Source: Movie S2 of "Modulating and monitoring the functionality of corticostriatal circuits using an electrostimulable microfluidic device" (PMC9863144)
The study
The authors build a microfluidic chip in which rat cortical and striatal neurons are plated on opposite sides, with neurites growing through narrow microchannels towards a shared synapse canal. Holes for electrodes allow electrical stimulation during live imaging.

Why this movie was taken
It tests imaging with a genetic calcium sensor. Only the cortical neurons (from 1–2-day-old rats) were electroporated, with synaptophysin-GCaMP6f, a presynaptic sensor that brightens when calcium rises; imaged at 14–21 days in culture, 30 °C, with CNQX and AP5 in the bath. The label "Physin-GC6f_10AP" means a stimulus of 10 action potentials (apparently at 100 Hz). Single panel, epifluorescence, 40x; colour appears to be a false-colour intensity scale (dark blue low, red/yellow high). The dashed lines are unlabelled; they probably outline the canal and microchannels. Calcium images were acquired at 100 Hz, but movie playback speed and the stimulus frame are not given. No clock or scale bar is visible in the frames supplied.

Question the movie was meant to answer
Does the sensor signal change when the chip is stimulated, and if so where, when and for how long?

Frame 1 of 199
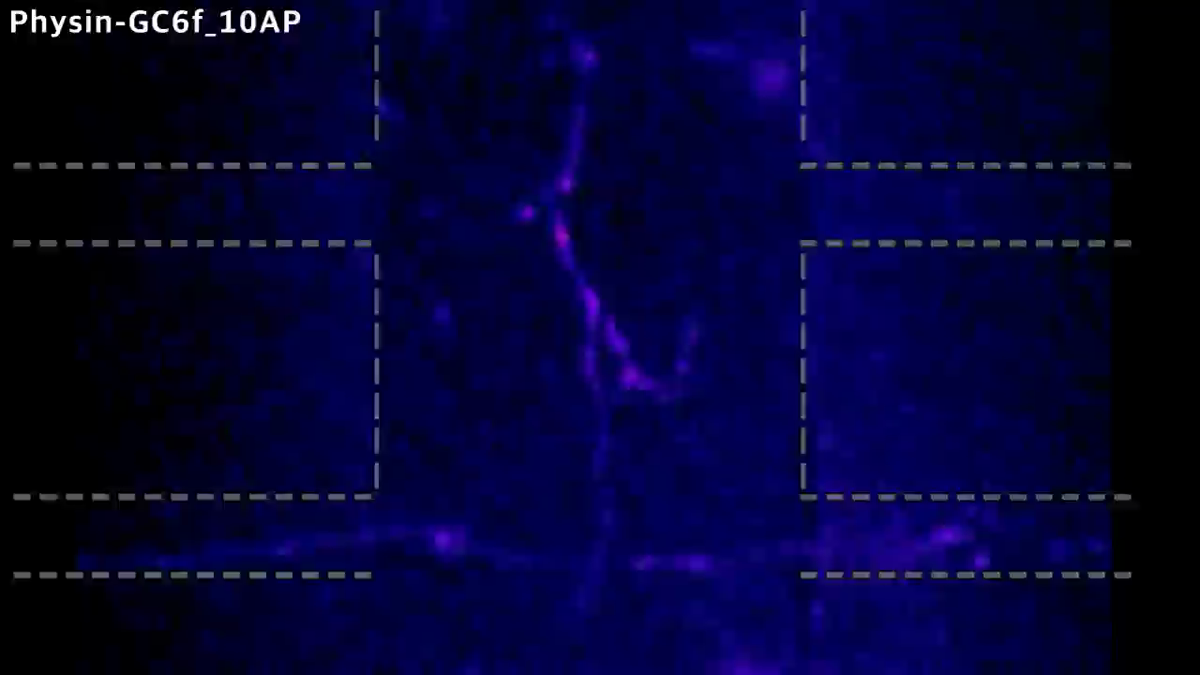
The cortical axons appear to be at rest, with only a dim synaptophysin-GCaMP6f signal strung along thin processes. Because synaptophysin is a synaptic vesicle protein, the sensor collects where vesicles cluster, so the brighter beads are probably en passant boutons, joined by fainter axon shaft. One axon runs along the probable synapse canal and gives off a beaded side branch; another process crosses the canal, in line with the lower microchannels on both sides. Only cortical neurons carry the sensor, so their striatal partners are present but invisible.

In axons generally, an action potential opens voltage-gated calcium channels at each bouton, and the brief calcium entry triggers glutamate release before buffers and pumps clear it. The 10-spike train should make these entries add up, since at 100 Hz it would last only about 0.1 s, faster than GCaMP6f decays. CNQX and AP5 block AMPA and NMDA receptors, so any rise should reflect spikes driven directly in the axons rather than glutamatergic network activity.

Resting brightness depends on sensor quantity as well as calcium, so bead-to-bead differences do not yet rank activity. The test is whether each bouton rises above this baseline, and whether all do so together.

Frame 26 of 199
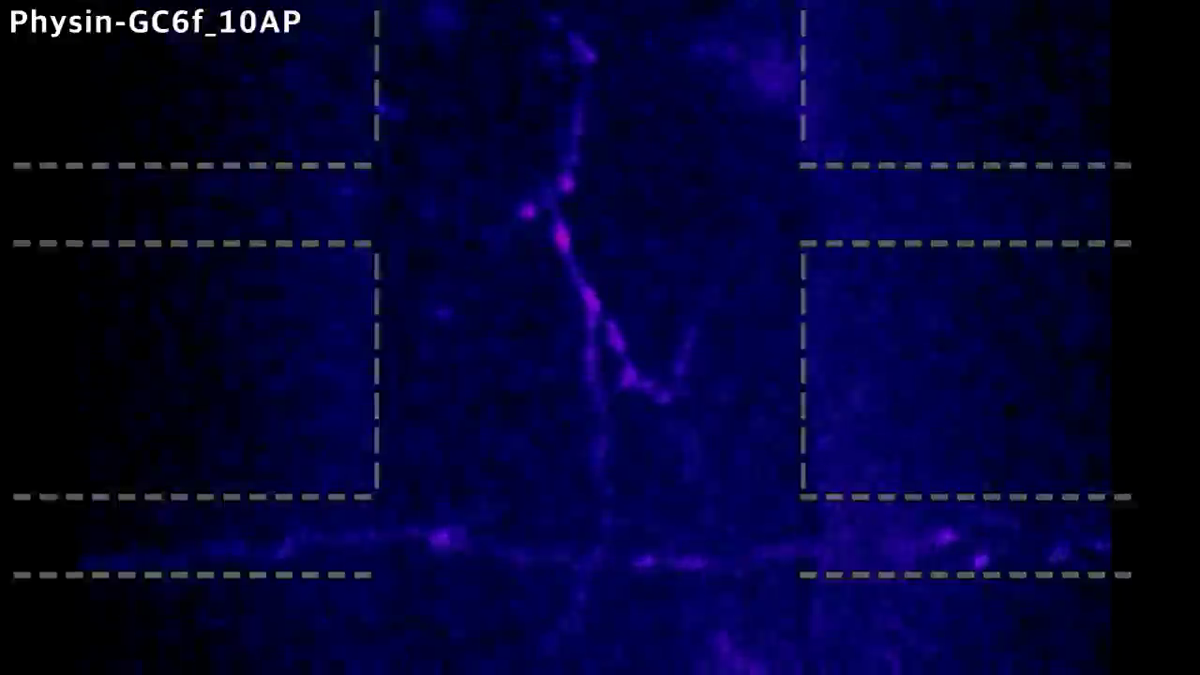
The cortical axons stay at rest: none of the boutons shows a sustained calcium rise, and the small flickers along the side branch and the dimmer crossing process come and go without building or spreading. A train of spikes reaching these axons should brighten many boutons on the same axon almost together, so the train has probably not reached them yet, although an isolated spike could be lost in this noise.

This quiet fits AMPA and NMDA receptor block, which should keep network bursts from driving the axons, but there is no unblocked comparison here. The brighter beads also keep their places, as expected if they are settled vesicle clusters at boutons rather than vesicle packets travelling along the axon, though the interval may be too short to exclude slow transport. The stretch therefore gives a steady baseline, against which a later rise common to many boutons could be attributed to the stimulus.

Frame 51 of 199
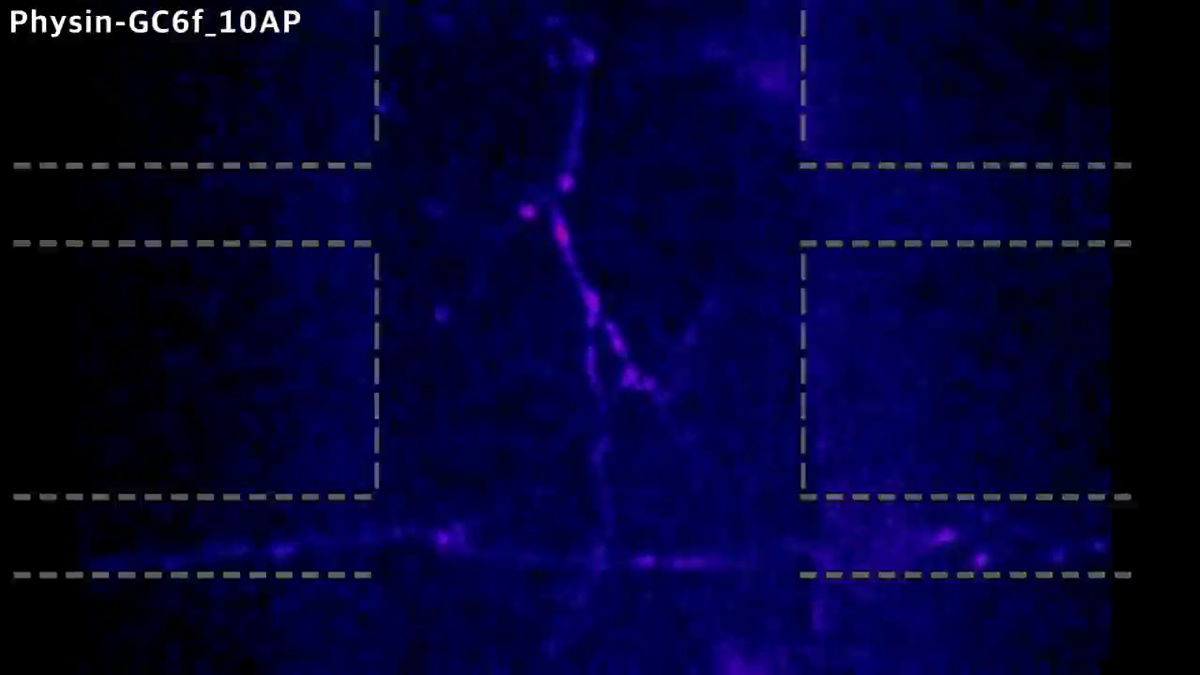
The cortical axons are still at rest, and no bouton on the canal axon, its side branch or the crossing process shows a calcium rise that lasts or is shared with its neighbours. The outer end of the side branch fades in and out, and a faint isolated spot beside the canal axon wavers without building. Both changes are no larger than frame-to-frame noise in such dim structures. The spot stays in place, so it could be a bouton on an axon too thin to see, but it could also be debris.

The brighter boutons neither climb nor clearly dim, which suggests resting calcium is steady and bleaching is small so far. If these frames keep the 100 Hz acquisition rate, the interval covers only about a quarter of a second. A GCaMP6f response to ten spikes should outlast the few frames between views, so the train has probably still not reached these axons.

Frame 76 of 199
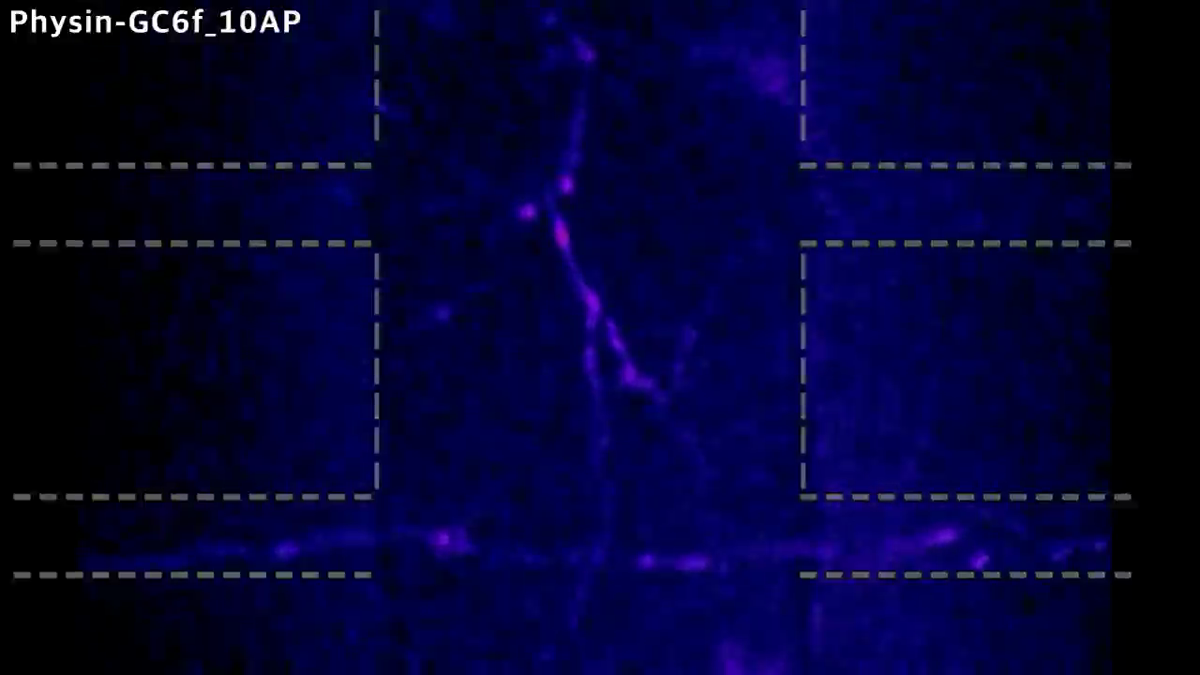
The cortical axons remain at rest, and the boutons on the canal axon, its side branch and the crossing process still show no shared calcium rise. The beads on the crossing process look slightly crisper at the end of the interval, but the canal axon's boutons do not brighten with them. The difference is within the flicker seen so far, so it is not evidence of a spike train.

The faint segment beyond the bend in the side branch keeps reappearing along the same line. It is therefore probably a real, thin stretch of axon carrying little sensor, near the detection limit, rather than one switching on and off. A similarly dim axon could hide a small response, but ten summed calcium entries should be obvious at the brighter boutons. Their steadiness suggests that calcium entry and clearance remain balanced, and that the train has probably still not reached these axons.

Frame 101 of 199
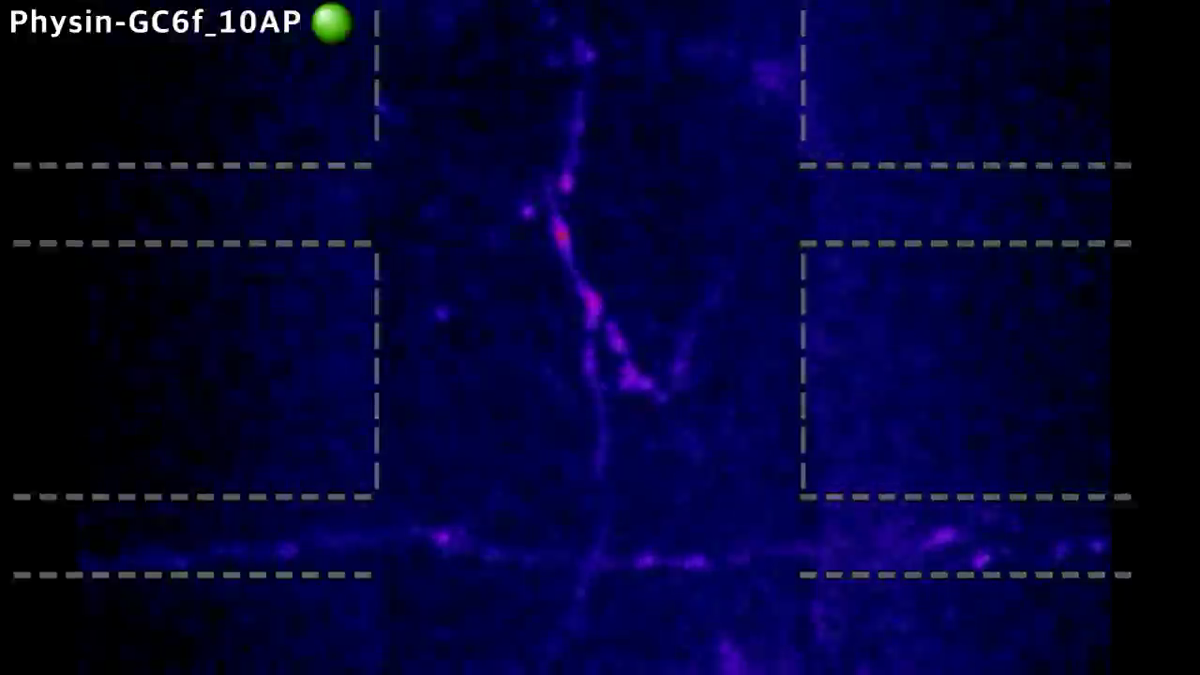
The canal axon is probably just starting to respond. The stimulus mark comes on in this frame, and in the same frame the boutons just above and at the branch point, along with the side branch's cluster, become slightly brighter together; the branch-point bouton stands out most clearly from its earlier flicker. Until then both axons held their resting level, including the frame just before, which supports the earlier reading that the train had not yet arrived.

A rise shared along a parent axon and its branch is what a spike invading both would produce, as calcium channels open at each bouton. The evidence still rests on a single frame: most of these steps are only a few times the usual flicker, and the small bouton beside the axon does not brighten. The crossing process does not brighten either, so its axon may not have been recruited, or its response may be too small to see yet.

If frames are 10 ms apart, only the first one or two of the ten spikes could have arrived, and GCaMP6f lags behind calcium. A real response should therefore keep building.

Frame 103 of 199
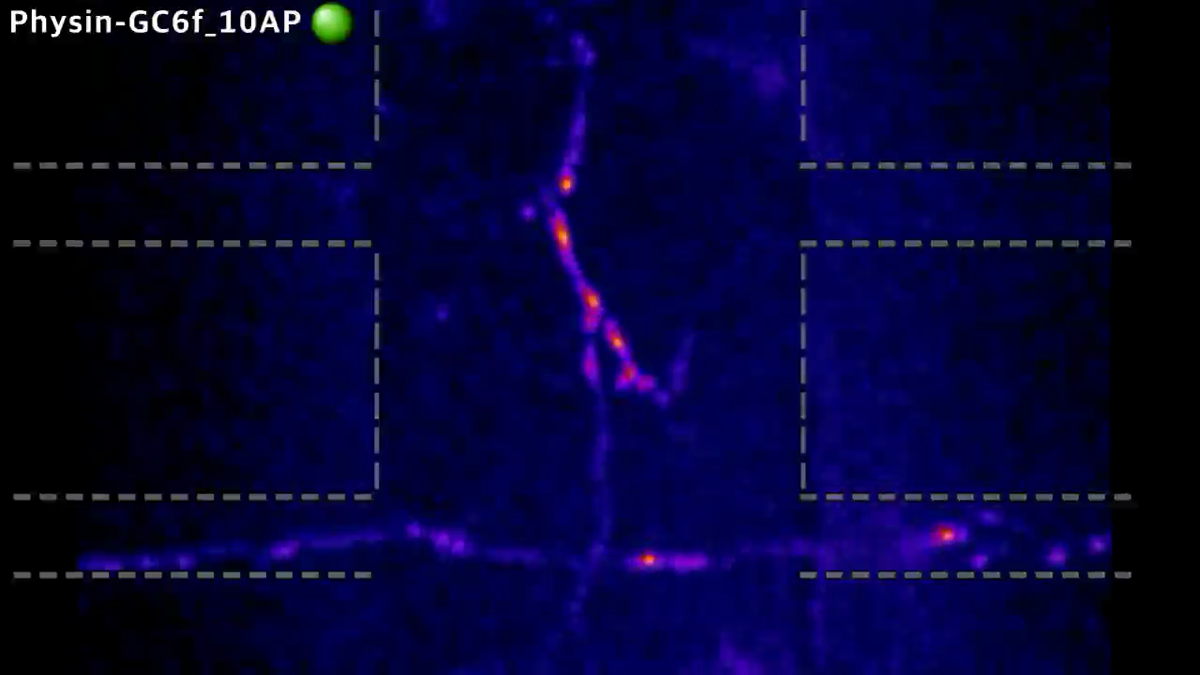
The cortical axons are now clearly responding to stimulation: calcium is rising at boutons along the canal axon, its side branch and the crossing process. The canal axon's boutons lead by about one frame, the crossing process's beads begin to rise in the next, and both axons then brighten sharply in the current frame, including beads in the microchannels on either side. The crossing process has therefore been recruited after all; its response was just not visible at the last note.

Spikes should cross this field in about a millisecond or less, so the near-simultaneous rise fits propagating spikes opening calcium channels at each bouton. The canal axon's slight lead is not explained by brighter resting boutons alone, because a similarly bright bead on the crossing process did not share it. If frames are 10 ms apart it is about one spike interval, so a weaker first calcium entry or one missed spike in the crossing axon could account for it, but noise could too. With CNQX and AP5 present, direct electrical excitation is the likeliest cause.

The increase is concentrated at boutons, while the thin shaft below the branch, the isolated spot and the small bouton beside the axon change little. A lamp or focus change is therefore unlikely. The abrupt climb probably reflects calcium from successive spikes adding up and GCaMP6f's delayed, steeply cooperative binding.

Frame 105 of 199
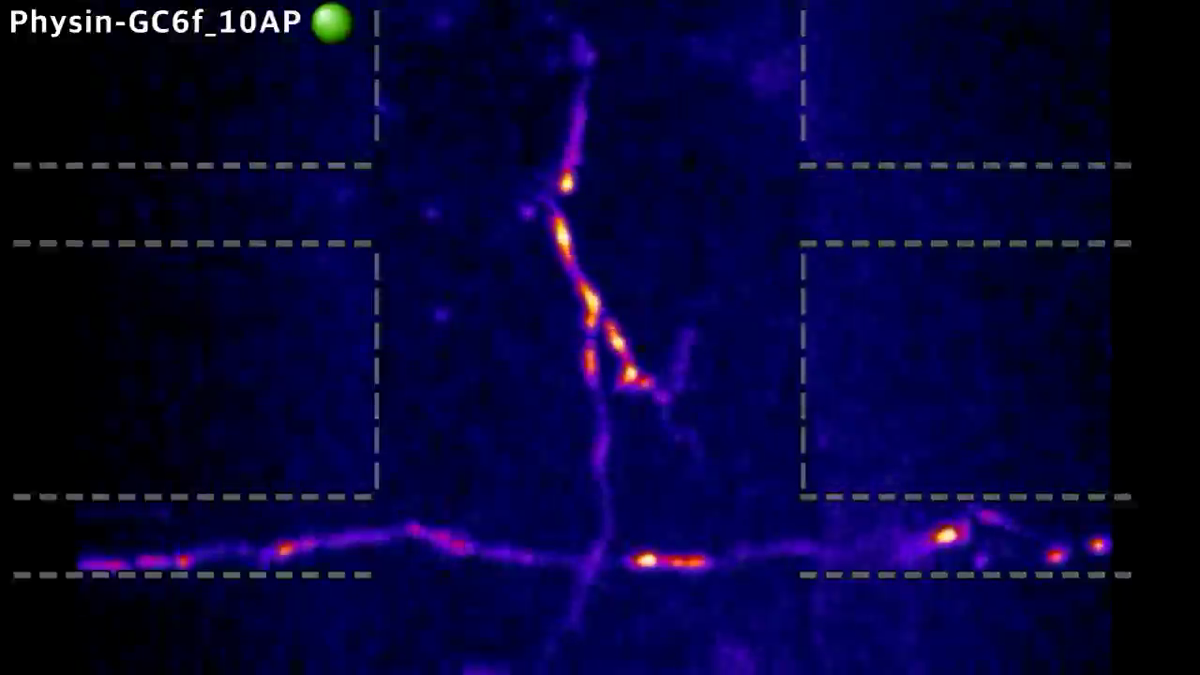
Calcium is still building in both cortical axons. Their boutons brighten at each successive frame, including those of the crossing process within the microchannels on either side. The stimulus mark has been on for five frames, so if frames are 10 ms apart a 100 Hz train would be only about half over. The steady climb therefore fits calcium entering with each spike faster than boutons can clear it, plus GCaMP6f's binding lag.

The response now extends beyond the bright beads. The thin shaft below the branch point, which I described as changing little, is brightening too, as are shaft stretches of the crossing process and the faint twigs at the side branch's end. Stray sensor in the shaft probably reports calcium entering there or diffusing from boutons, though small unresolved boutons could contribute.

Farther out from the canal axon, a bead that was almost invisible at rest also begins to brighten, so at least one weakly labelled axon is probably joining in. The isolated spot and the small bouton beside the canal axon stay flat, which still argues against a lamp change. They may belong to unrecruited axons, or be debris.

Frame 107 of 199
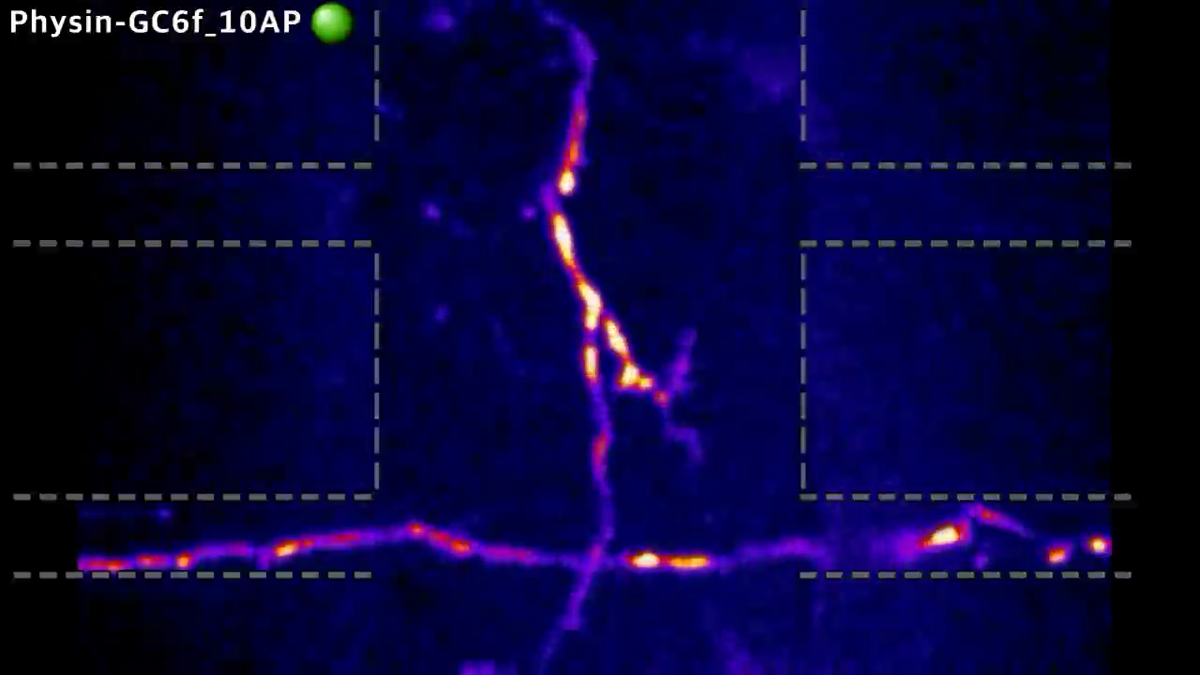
Calcium is still climbing in both cortical axons, with no sign yet of a peak. Boutons of the canal axon and its side branch brighten again, as do the crossing process's beads. Their steps are now mostly shrinking, while the shaft below the branch, the twigs and the canal axon beyond the crossing take their largest step so far in the current frame. The brightest boutons are near the top of the display scale, so their levelling off cannot be trusted. If frames are 10 ms apart, the stimulus mark has been on for about 70 ms, so a 100 Hz train should still be running and calcium is probably still entering with each spike, with GCaMP6f following behind.

The shaft below the branch brightens unevenly, with a distinct bead midway along it, and another bead stands out at the side branch's bend. This favours small, vesicle-poor boutons as part of the apparent shaft signal, although shaft calcium probably rises too. The dim bead farther out from the canal axon is now several times brighter than at rest, and a thin neurite in the left microchannel emerges, so more weakly labelled axons probably respond. The isolated spot and the small bouton beside the axon remain nearly flat.

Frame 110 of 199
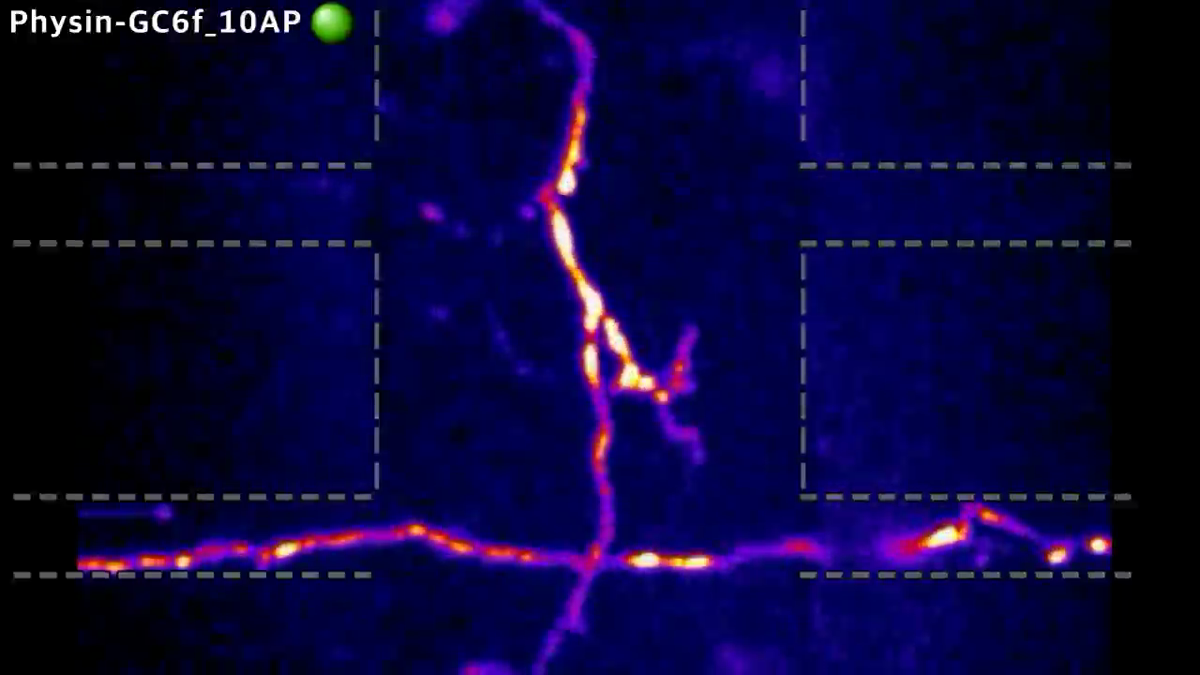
Calcium signal is still rising in both cortical axons, now most visibly where little sensor sits: the shaft below the branch, the side branch's twigs, and the stretches between beads on the crossing process. The brightest boutons look nearly flat, but they are close to the display ceiling, so this does not show that their calcium has peaked.

Much fainter processes are also emerging. The thin neurite in the left microchannel and a faint arc beside the canal axon become clearer, and processes at the upper and lower ends of the canal axon brighten. A row of dim beads now runs from the responding bead farther out toward the small bouton beside the canal axon, probably one thin, weakly labelled axon that has been recruited. The small bouton at the end of that row does not brighten with it, and the isolated spot stays within its usual flicker, so neither can yet be called a responder.

The stimulus mark has been on for ten frames. At 10 ms per frame that is 100 ms, just the length of ten spikes at 100 Hz, so the train should be ending about now. The rise until here can therefore reflect continuing calcium entry, with GCaMP6f's binding lag expected to carry it a little further.

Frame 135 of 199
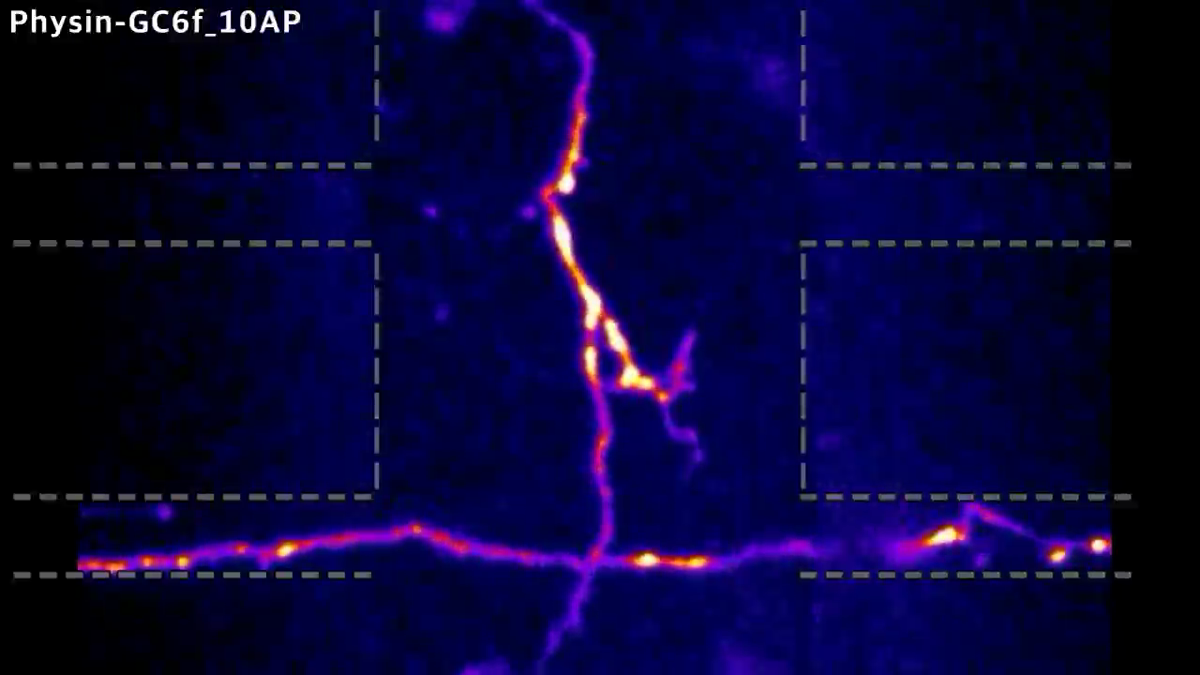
The cortical axons pass their peak and begin to recover. Where the display is not saturated, signal peaks near frame 116, stays high to about frame 120, then falls along the canal axon's lower shaft, the side branch's twigs and the crossing process, so calcium removal now exceeds entry. In boutons generally, plasma-membrane pumps and sodium-calcium exchange do much of this, helped by mitochondria and ER, while GCaMP6f's slow calcium release stretches the visible decay. The brightest boutons look slow to fall, but they are near the display ceiling, so this does not show slower clearance there.

The row of dim beads beside the canal axon fades and the faint arc is nearly lost again. Their rise and fall with the main axons supports weakly labelled, responding axons rather than debris. The small bouton stays flat, and the isolated spot's change is too slight to judge.

Decline starts while the stimulus mark is still on; the mark lasts 31 frames and is gone after frame 131, about 310 ms at 10 ms per frame. It has the same length in the study's companion movies, including one with 100 spikes, so it does not show how long the train lasted. In the companion ten-spike Fluo5F movie, where the mark appears at the same frame, the dye stops rising after ten frames. The train here therefore probably ended near frame 110, and the rise after that is mostly GCaMP6f's lag.

